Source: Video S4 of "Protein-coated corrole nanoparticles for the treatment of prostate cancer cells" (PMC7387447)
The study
The authors make nanoparticles of a gallium corrole, (2)Ga, coated with human serum albumin (HSA), add them to cultured human DU-145 prostate cancer cells, and test how the corrole enters and affects the cells, in the dark and after light excitation.

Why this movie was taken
It belongs to the light-excitation experiments. Live DU-145 cells were loaded with CellROX green, a reactive oxygen species (ROS) probe that fluoresces more strongly when oxidised (10 µM for 30 min, then washed, in the matching dark assay), given (2)Ga/HSA nanoparticles and exposed to light that excites the corrole (CFP filter, about 430 nm). The dose and the timing of the light in this movie are not given in the text available. Single greyscale panel, probably the CellROX green (FITC) channel; widefield IN Cell Analyzer 2000, ×20 objective. 16 frames, about 1 min apart; the printed clock runs from 00:00:00 to 00:15:00 (read as h:min:s). No scale bar.

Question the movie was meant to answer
Does the ROS probe signal change in cells given the nanoparticles and light, and if so when and where?

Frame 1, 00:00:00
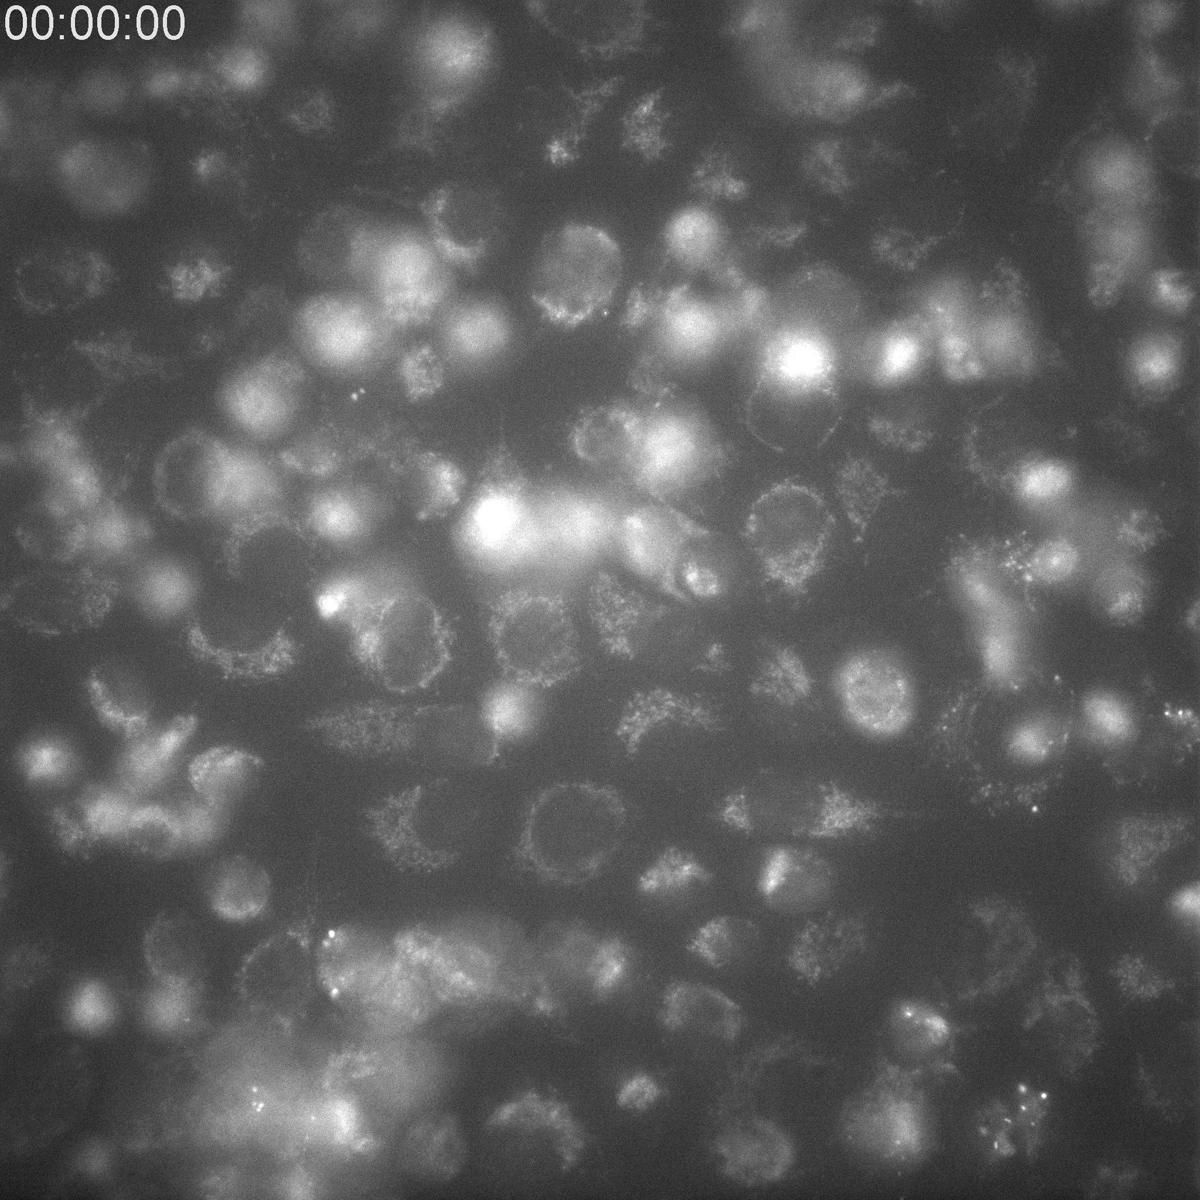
These DU-145 prostate cancer cells carry two things that should interact: a gallium corrole, which probably entered by endocytosis in its albumin coat, and CellROX green, which reports oxidation. In earlier work on the same cell line, (2)Ga particles settled mainly in the endoplasmic reticulum and lysosomes, with little in mitochondria (PMC6381154). A light-excited gallium corrole can pass its energy to oxygen, forming singlet oxygen and other ROS, so the experiment asks whether illumination overwhelms the antioxidants that normally keep ROS low, and where. Oxidised CellROX green binds DNA, so its signal gathers in nuclei and mitochondria (PMC13407569); location therefore reflects binding as well as where ROS arise.

At the start, the probe's signal is mainly cytoplasmic. In flat, in-focus cells it marks fine grains and short threads, gathered in crescents or rings around a darker nucleus, most likely mitochondria showing baseline oxidation. The study's companion control cells show the same grains and dark nuclei, so these cells are probably still near rest. A few cells carry brighter, separate dots, which could be endosomes or lysosomes, oxidised clumps of mitochondria, or nanoparticle material. Rounded and piled-up cells look brightest, but they are thick and out of focus, so this alone does not show greater oxidative stress; some may be dividing, loosely attached or already damaged.

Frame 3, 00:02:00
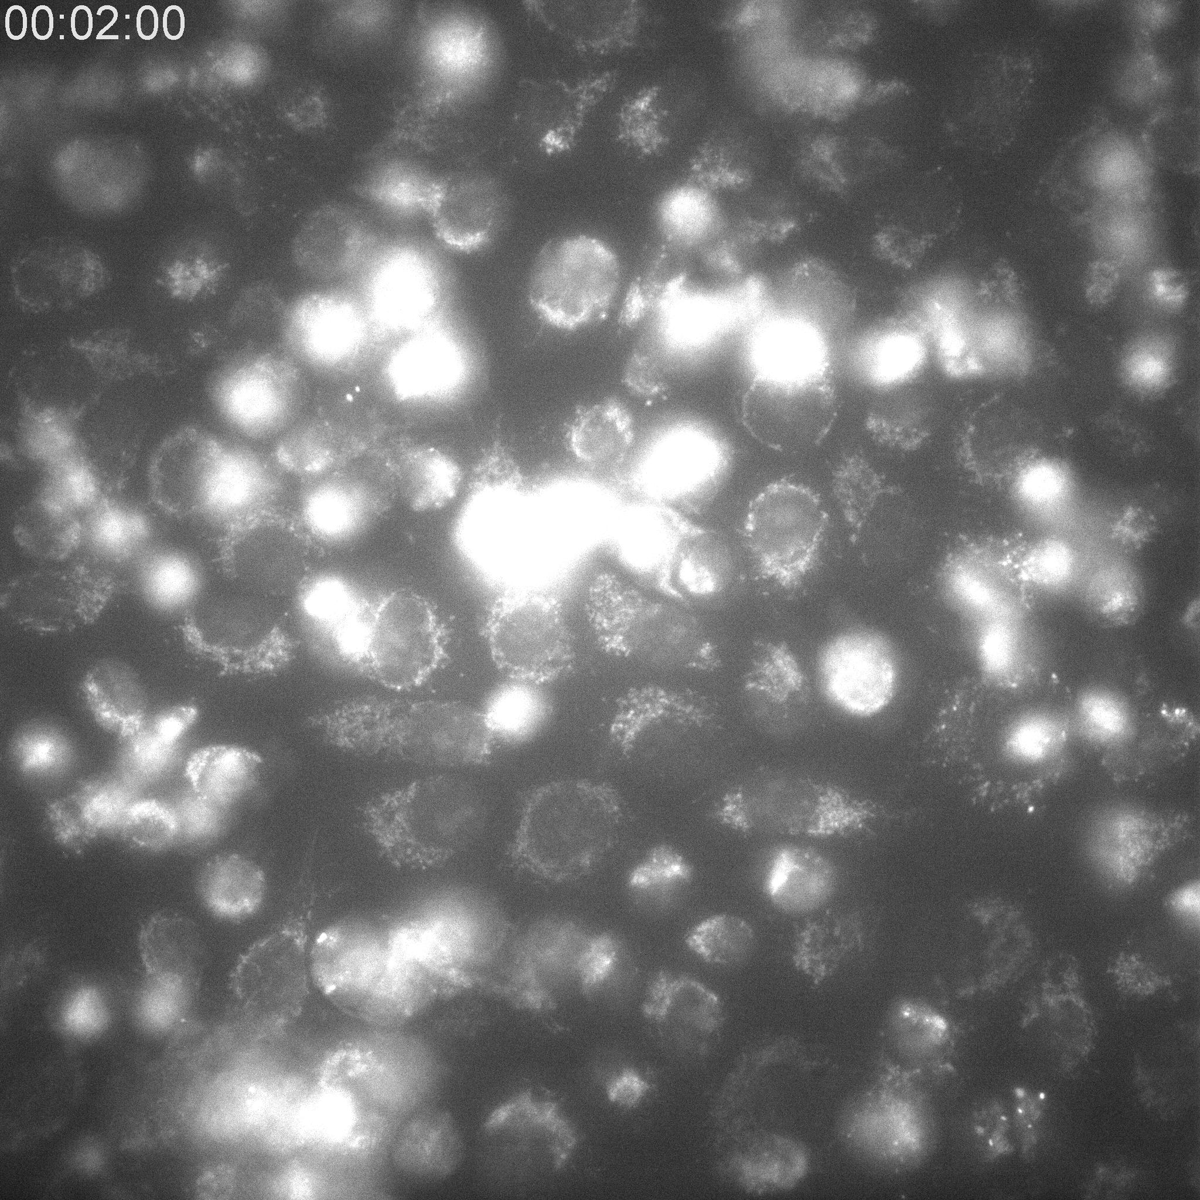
The cells are oxidising more CellROX from the first minute, as expected if light-excited corrole is producing ROS faster than glutathione and antioxidant enzymes can remove them. About four in ten small patches of the field gain over 20% by 00:02, whereas the study's companion control cells stay flat over the same time. That makes it unlikely that routine imaging light alone is oxidising the probe, although the control's exact light and corrole conditions are not given. The response is uneven: the central cluster brightens and saturates from the first minute, and the group above it saturates mostly in the second. Others barely change, arguing against a uniform gain in lamp or camera brightness. Cells may differ in corrole uptake, probe load or antioxidant reserve, but thickness also exaggerates the rise in rounded cells.

In flat cells, the mitochondria-like grains brighten modestly and keep their perinuclear arrangement. Several formerly dark nuclei now carry a faint, diffuse signal, including in cells away from the brightest clusters, so stray blur is unlikely to explain all of it. Oxidised probe is probably reaching and binding nuclear DNA; this need not mean that ROS form there.

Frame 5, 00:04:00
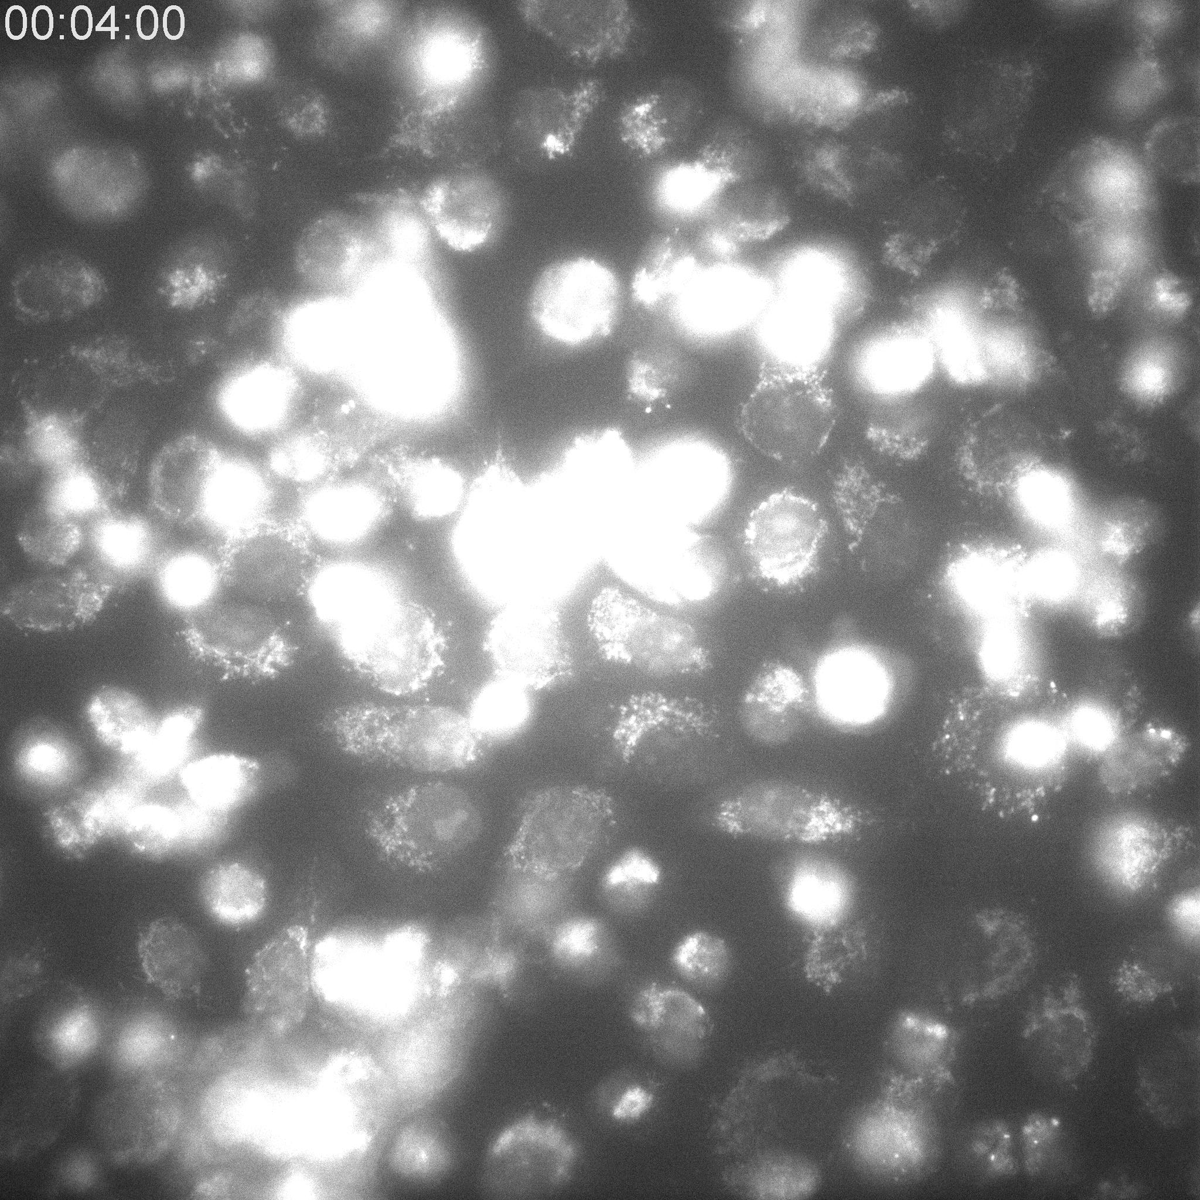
The cells are still accumulating oxidised CellROX faster than they can clear or repair the damage, and more of them are now tipping into the steep response. A small cell beside the central cluster shows this well: its perinuclear grains and darker nucleus are resolved at first, brighten by 00:03, then vanish into saturation by 00:04. Because it began in reasonable focus, thickness alone cannot explain such a rise. Such late, abrupt climbs would fit exhausted antioxidant reserve, or damaged mitochondria adding their own ROS, though neither is measured here.

One cell is already losing hold of its surface. The large isolated round cell to the right of the lower centre pushes out a dim, smooth lobe along one side by 00:03, still present but changed in shape at 00:04, beside a smaller bump above. This looks like a membrane bleb, where membrane lifts off the actin cortex.

Flatter cells respond more slowly, but their nuclei are clearly filling. A few show compact brighter bodies inside, probably nucleoli, whose RNA and surrounding DNA may bind the oxidised probe. Mitochondria-like grains also brighten and look more separate in some cells; early fragmentation is possible but unproven at this resolution. Some cells next to saturated neighbours stay dim, so oxidation still seems largely cell by cell.

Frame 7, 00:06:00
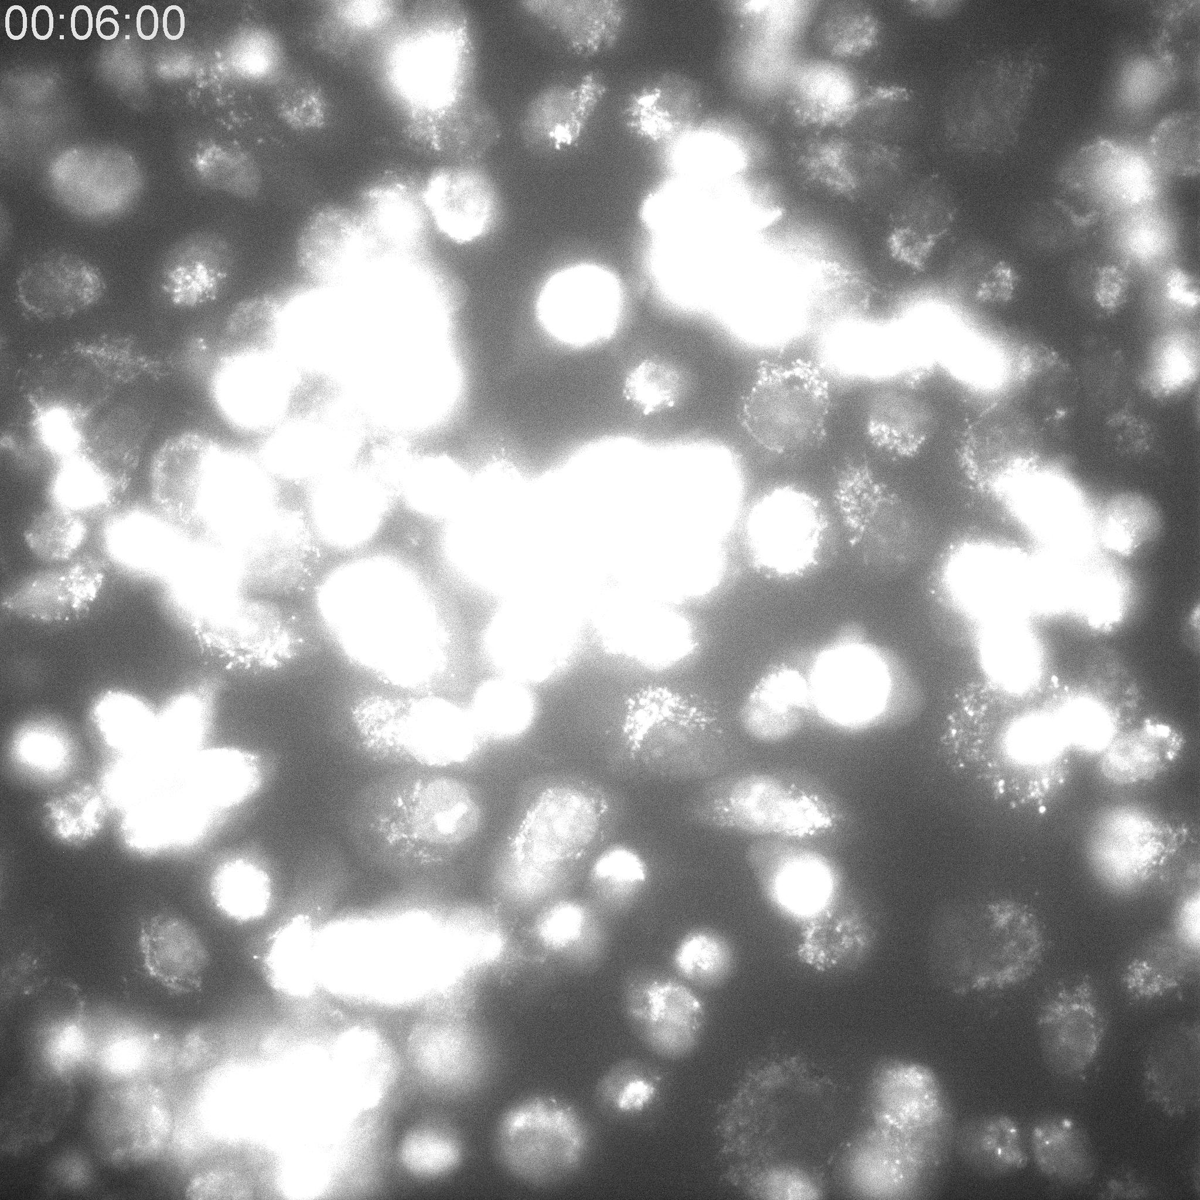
Oxidation is now overtaking flat cells as well, and in the clearest case the nucleus leads. In an elongated cell touching a bright rounded one, the nuclear end brightens by 00:05 and saturates by 00:06, while mitochondria-like grains at its far end stay resolved. The rounded neighbour may add some glare. Still, this order suggests that oxidised CellROX is accumulating on nucleic acids, perhaps helped by probe leaving stressed mitochondria or by chromatin becoming more accessible; neither is shown. Just below it, a slower cell's probable nucleolus brightens well above the surrounding nucleus.

The large round cell right of the lower centre is blebbing dynamically. Its side lobe is gone by 00:05 while another opens underneath; by 00:06 that one has gone and the side bulges again. In other cells, blebs retract over 1–2 minutes as a new actin cortex forms inside them and contracts (PMC4632591), so this cell probably still has a working cortex and ATP.

A cell flanking the lower cluster goes from separate grains to saturation in two minutes, yet a small cell nearby keeps its dim nucleus and perinuclear grains. Shared uptake or diffusing hydrogen peroxide could link neighbours, but isolated cells also saturate, so contact is not required. Saturation does not itself indicate death.

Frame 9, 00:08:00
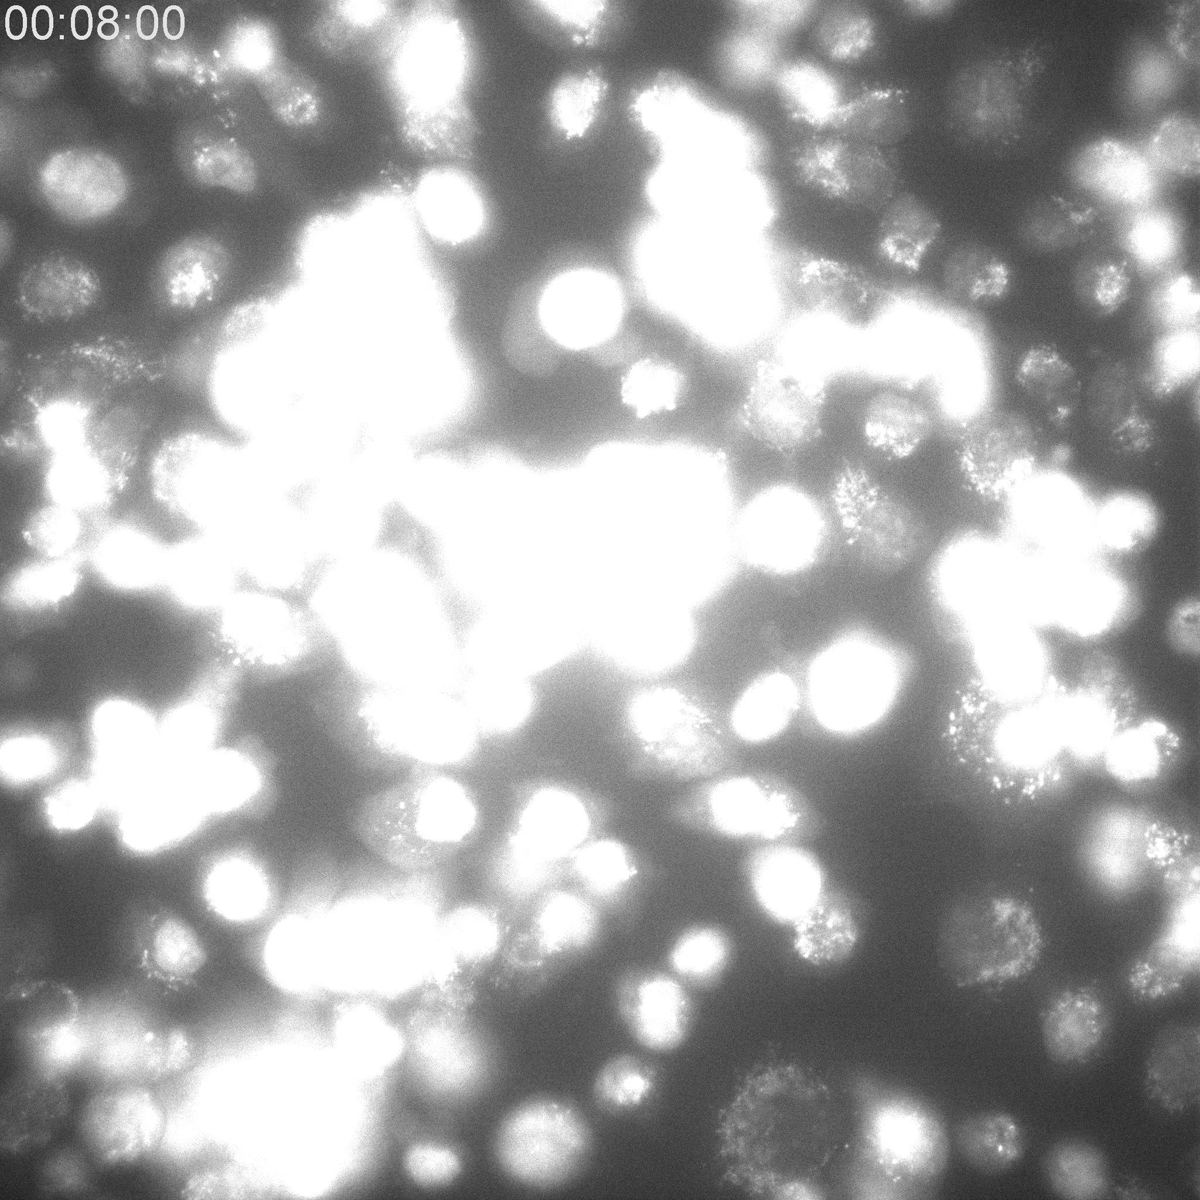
Oxidised CellROX is now concentrating on nuclear contents, and this interval strengthens the nucleus-first reading. The flat cell with the bright probable nucleolus fills its whole nucleus by 00:07 and saturates it by 00:08, while its cytoplasm stays dim and its mitochondria-like grains remain separate. The sharp nuclear boundary argues against neighbouring glare. The spindle-shaped cell nearby also saturates centrally, with grains still visible at one end. Probe oxidised elsewhere is probably binding DNA and RNA; altered chromatin or nuclear permeability could add to this, but neither is measured.

Blebbing is reaching more cells. The isolated, saturated round cell near the upper centre gains dim, smooth lobes at 00:07 that enlarge in the same places by 00:08, and a small rounded protrusion appears beside the right-hand cluster. Below the centre, another saturated cell loses a side lobe it had held since about 00:05. So some cells still retract blebs while others begin to keep them. Blebbing suggests injury, not necessarily death. The large flat cell near the lower edge still keeps a dark nucleus, so susceptibility remains uneven.

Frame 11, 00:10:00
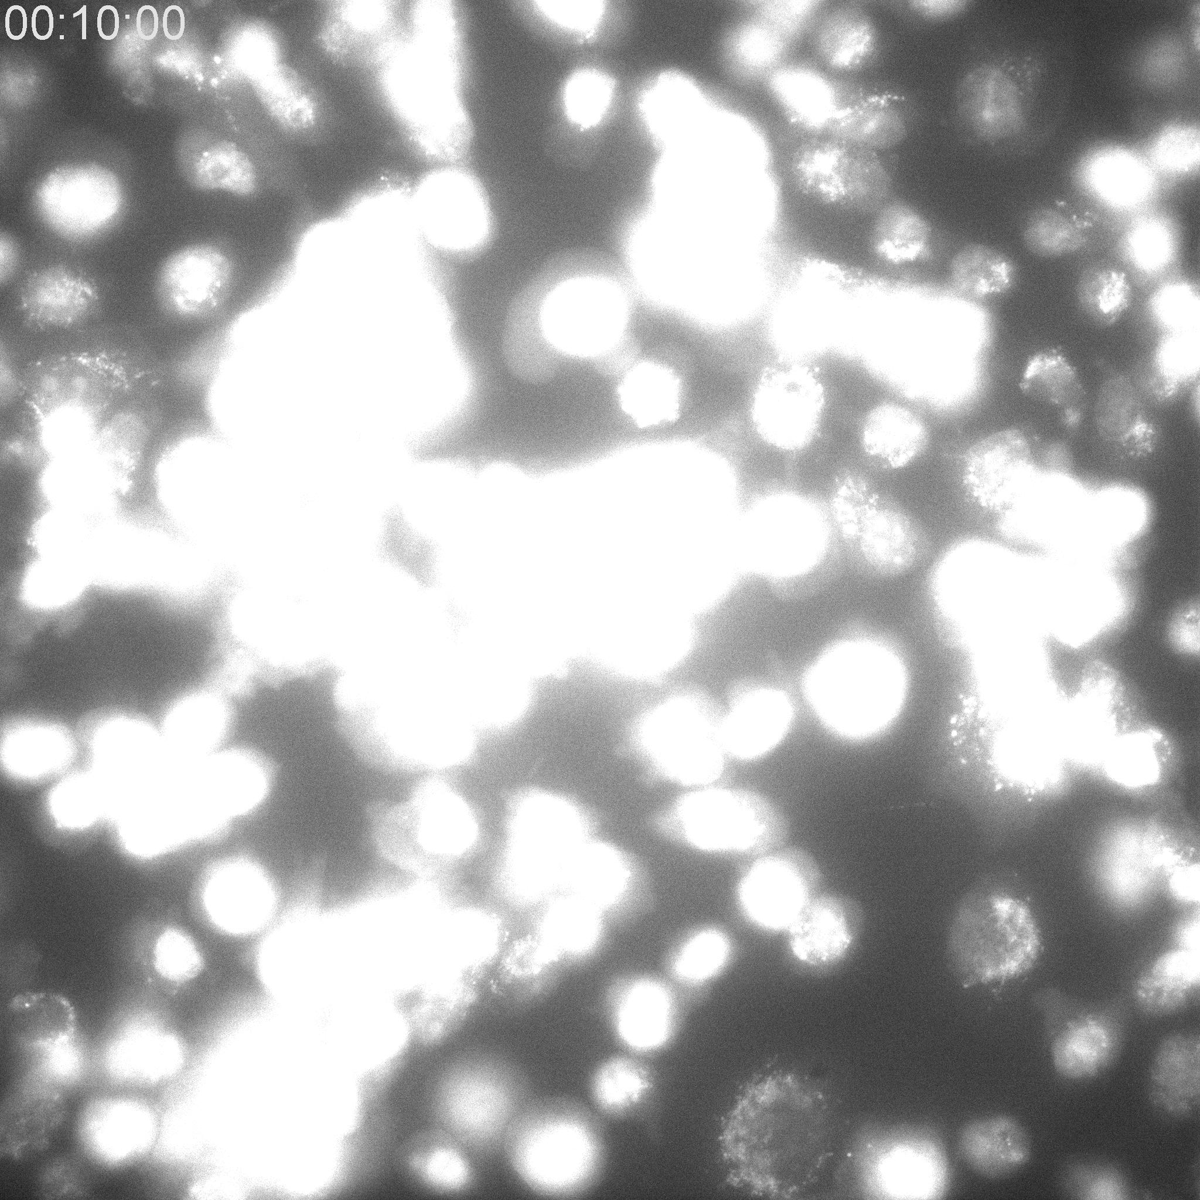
The damage now seems to be spreading from oxidation to cell structure. In the flat cell whose nucleus saturated by 00:08, the mitochondria-like grains dissolve into a smooth cytoplasmic haze by 00:10, and that haze draws in around the nucleus. Mitochondria that lose their integrity would probably release bound or trapped probe, although defocus or glare could also hide the grains.

Conversions continue, often nucleus first. A granular cell below the upper-right cluster brightens centrally at 00:09, then saturates its nucleus by 00:10 while grains stay visible around it. Its outline also tightens, perhaps an early contraction.

The blebbing reading gains support. The isolated round cell's smooth lobe near the upper centre persists and widens around it, the protrusion by the right-hand cluster remains, and similar faint lobes appear on a few other saturated cells. In contrast, the large round cell right of the lower centre bulges at one corner at 00:09 and is round again by 00:10, so its blebs still retract. Smooth, probe-filled lobes without grains fit cytosol swelling beneath detached membrane; rupture is not shown. The large flat cell near the lower edge keeps its grains and a dim nucleus, but that nucleus is slowly rising, so it lags rather than escapes.

